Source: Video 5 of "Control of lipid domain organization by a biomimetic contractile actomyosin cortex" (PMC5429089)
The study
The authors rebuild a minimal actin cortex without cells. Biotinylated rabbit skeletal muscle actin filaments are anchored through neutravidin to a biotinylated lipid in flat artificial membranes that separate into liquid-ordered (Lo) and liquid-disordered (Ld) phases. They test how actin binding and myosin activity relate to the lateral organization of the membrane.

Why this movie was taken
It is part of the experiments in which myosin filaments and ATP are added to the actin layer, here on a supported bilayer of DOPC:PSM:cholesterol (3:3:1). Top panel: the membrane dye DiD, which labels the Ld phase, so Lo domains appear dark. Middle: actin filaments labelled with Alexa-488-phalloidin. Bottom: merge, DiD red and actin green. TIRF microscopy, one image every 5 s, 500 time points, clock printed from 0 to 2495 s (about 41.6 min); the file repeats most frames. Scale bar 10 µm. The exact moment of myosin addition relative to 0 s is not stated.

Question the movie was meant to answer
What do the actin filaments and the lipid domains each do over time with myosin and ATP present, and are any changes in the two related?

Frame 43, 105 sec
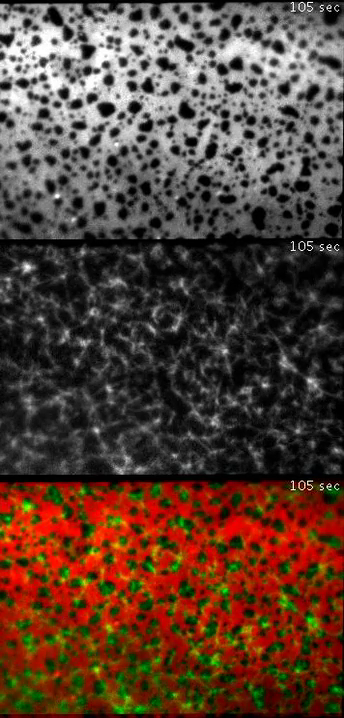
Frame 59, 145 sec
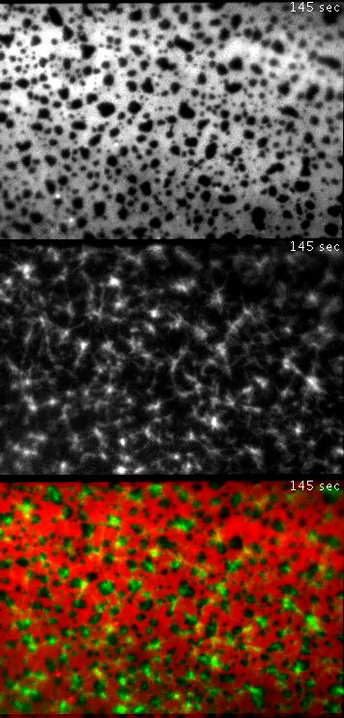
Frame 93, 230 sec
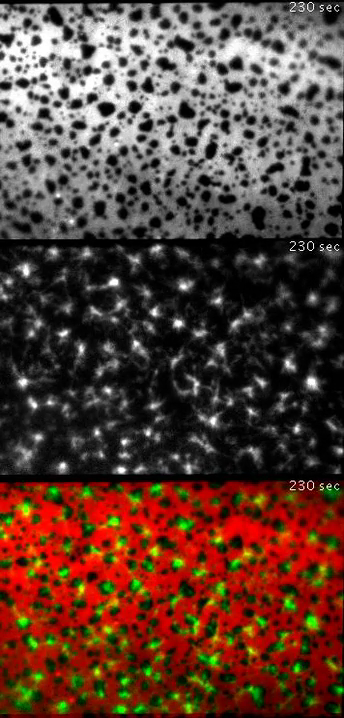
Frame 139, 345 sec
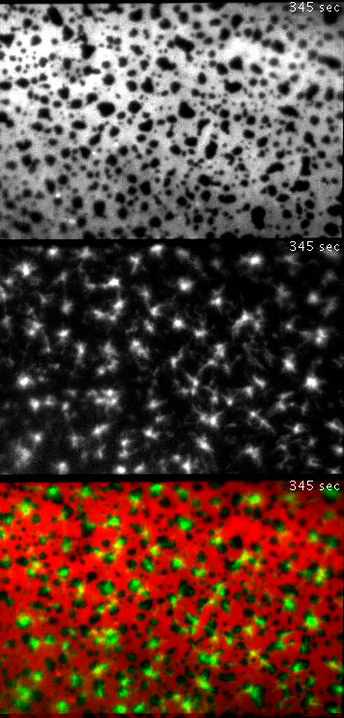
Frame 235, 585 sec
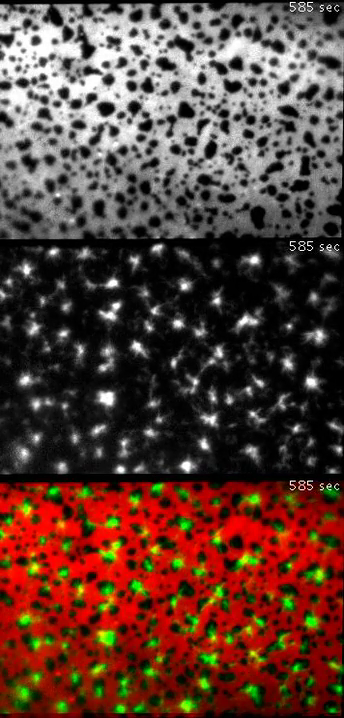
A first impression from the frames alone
Actin transiently loses its Lo bias during fast contraction, then regains it. Note measurements: the share of brightest actin over Lo drops from nearly nine-tenths at 60 s to about two-thirds by 105-145 s, then returns to about five-sixths by the end. The clusters barely move during the recovery, so the lipids probably do most of the catching up. Inference: pulling is faster than tether-lipid relaxation, so the linkage behaves as a slipping, rate-dependent coupling. Slow force might carry lipid along where fast force slips.

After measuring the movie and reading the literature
Actin clusters first, then lipid domains catch up
When myosin contracts an artificial actin layer, dense actin clusters form within one to two minutes, often off or at the edge of the ordered lipid domains, and ordered lipid then moves under the nearly stationary clusters over the following minutes to tens of minutes, restoring most of the original match.

First, what could not be tested: no movie lacks myosin, tethers were not imaged during contraction, and contraction speed was not varied. So the cause stays open.

Actin in this artificial cortex is anchored to a lipid that prefers the liquid-ordered (Lo) phase. The first reader saw the brightest actin lose its Lo preference during fast contraction and regain it. The pixels agree: the brightest 5% lies 82% over Lo at 45 s, 63% at 105 s and 80% at 2495 s. The dip appears in 14 of 15 image tiles and the recovery in 15 of 15.

Swapping images across time shows who moved. Actin of 105 s on the lipid map of 45 s gives the same low overlap, so actin moved over a nearly still membrane. Actin of 2495 s on the map of 145 s gives 55%, against 80% on its own map, so the recovery is lipid motion. After 145 s, 53 of 57 clusters gain Lo and 56 of 57 gain more than the average matched site elsewhere; between 30 and 145 s only 26 of 57 gain.

Several measurements limit this. The share of all actin over Lo hardly dips (49% to 47%, then 65%), and over the original Lo map it stays flat. The mean Lo/Ld actin ratio does not dip during contraction, and the whole-image correlation falls from 0.58 to 0.35 and regains only 0.41. So in Video 5 local compaction changed which actin was brightest; actin did not leave Lo in bulk. Capture is incomplete: of 26 clusters starting under half Lo, 15 end above half.

Video 1, with another lipid mixture, repeats the dip (15 of 15 tiles) and recovery (13 of 15), and there total actin does leave Lo, 83% to 75%. Video 2 is partial. Videos 4 and 7 are crops and do not count.

The best reading is a lag: myosin places clusters in one to two minutes and Lo follows, over tens of minutes in Video 5 and several minutes in Video 1. Whether Lo is pulled or passively wets the actin is unknown; Figure 2 shows actin binding alone reshapes domains with a time constant of 9.5 min at 24°C. The reader's slipping, rate-dependent link is not shown.

The paper already describes actin dragged over Ld, foci near boundaries and boundaries deforming at actin sites, but plots area and domain number, not overlap. Köster 2016, the closest outside study, could not be read. This adds timing and attribution to a proposed mechanism.

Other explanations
1. Tethers slipping across the boundary in a rate-dependent way (the reader's reading), about 20%. The needed tests, tether imaging and changed contraction speed, cannot be run here. For: in Video 1 total actin over Lo falls 0.83 to 0.75. Against: in Video 5 total actin over the original Lo is flat; untethered filament spans can cross Ld without slip; the link of local speed to dip is not significant (Spearman -0.47, P=0.08, 15 tiles).
2. Re-ranking of bright pixels, about 80% as a contributor to the Video 5 dip: local compaction makes actin over Ld and edges the brightest. For: flat total share and nearly flat distance profile, no dip in the mean ratio. It cannot explain the lipid-led recovery or Video 1's dip in total actin.
3. Passive wetting as the driver of recovery, about 40%. For: Figure 2C-D shows actin binding alone, without myosin, reshapes domains with a time constant of 9.5 min at 24°C, similar in order to about 17 min here; lipid gain continues after actin nearly stops. Against: the paper says active deformation forces appeared only with myosin and ATP, in monolayers. It fits the lag but removes the need for active pulling.
4. Focus, drift or misregistration, under 5%: dip in 14 of 15 tiles; shifts under 2 px.
5. Dye masking, under 10%; the rise in Lo area 0.33 to 0.37 is unexplained.
6. Coarsening unrelated to actin, under 5%: 56 of 57 clusters beat the matched-site mean.

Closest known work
Nearest, PMC5429089 (source, opened): actin dragged over Ld, boundaries deforming at actin sites, Lo-preferring tether. Left as new: the overlap time course, the delay, and showing by frozen maps and 57 clusters that the recovery is lipid motion. PMC3957580 (opened, passages): actin bound through DSPE-PEG-biotin gives Lo domains along filaments (Pearson -0.37), so Lo following actin is known; I saw no contraction time course in those passages. PMC9999349 (opened, one passage): slip bond of actin-ezrin allows contraction on membranes; different linker. PMC7616522 (opened, passages): a method. PMC3545444 and PMC11236970: abstracts only. Köster et al. 2016 PNAS, cited by the source for Lo domain disappearance, was not retrieved (the id I tried is not in the open collection) and could hold a similar result.

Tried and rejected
Focus, drift, channel offset and saturation as the cause. Dye masking. Contraction speed against dip size by tile: not significant. Bulk exit of actin from Lo: not seen in Video 5, seen modestly in Video 1. Videos 4 and 7 rejected as repeats because they are crops. Video 6's crop match used too small a template to trust. One script failed on a syntax error and was rerun.

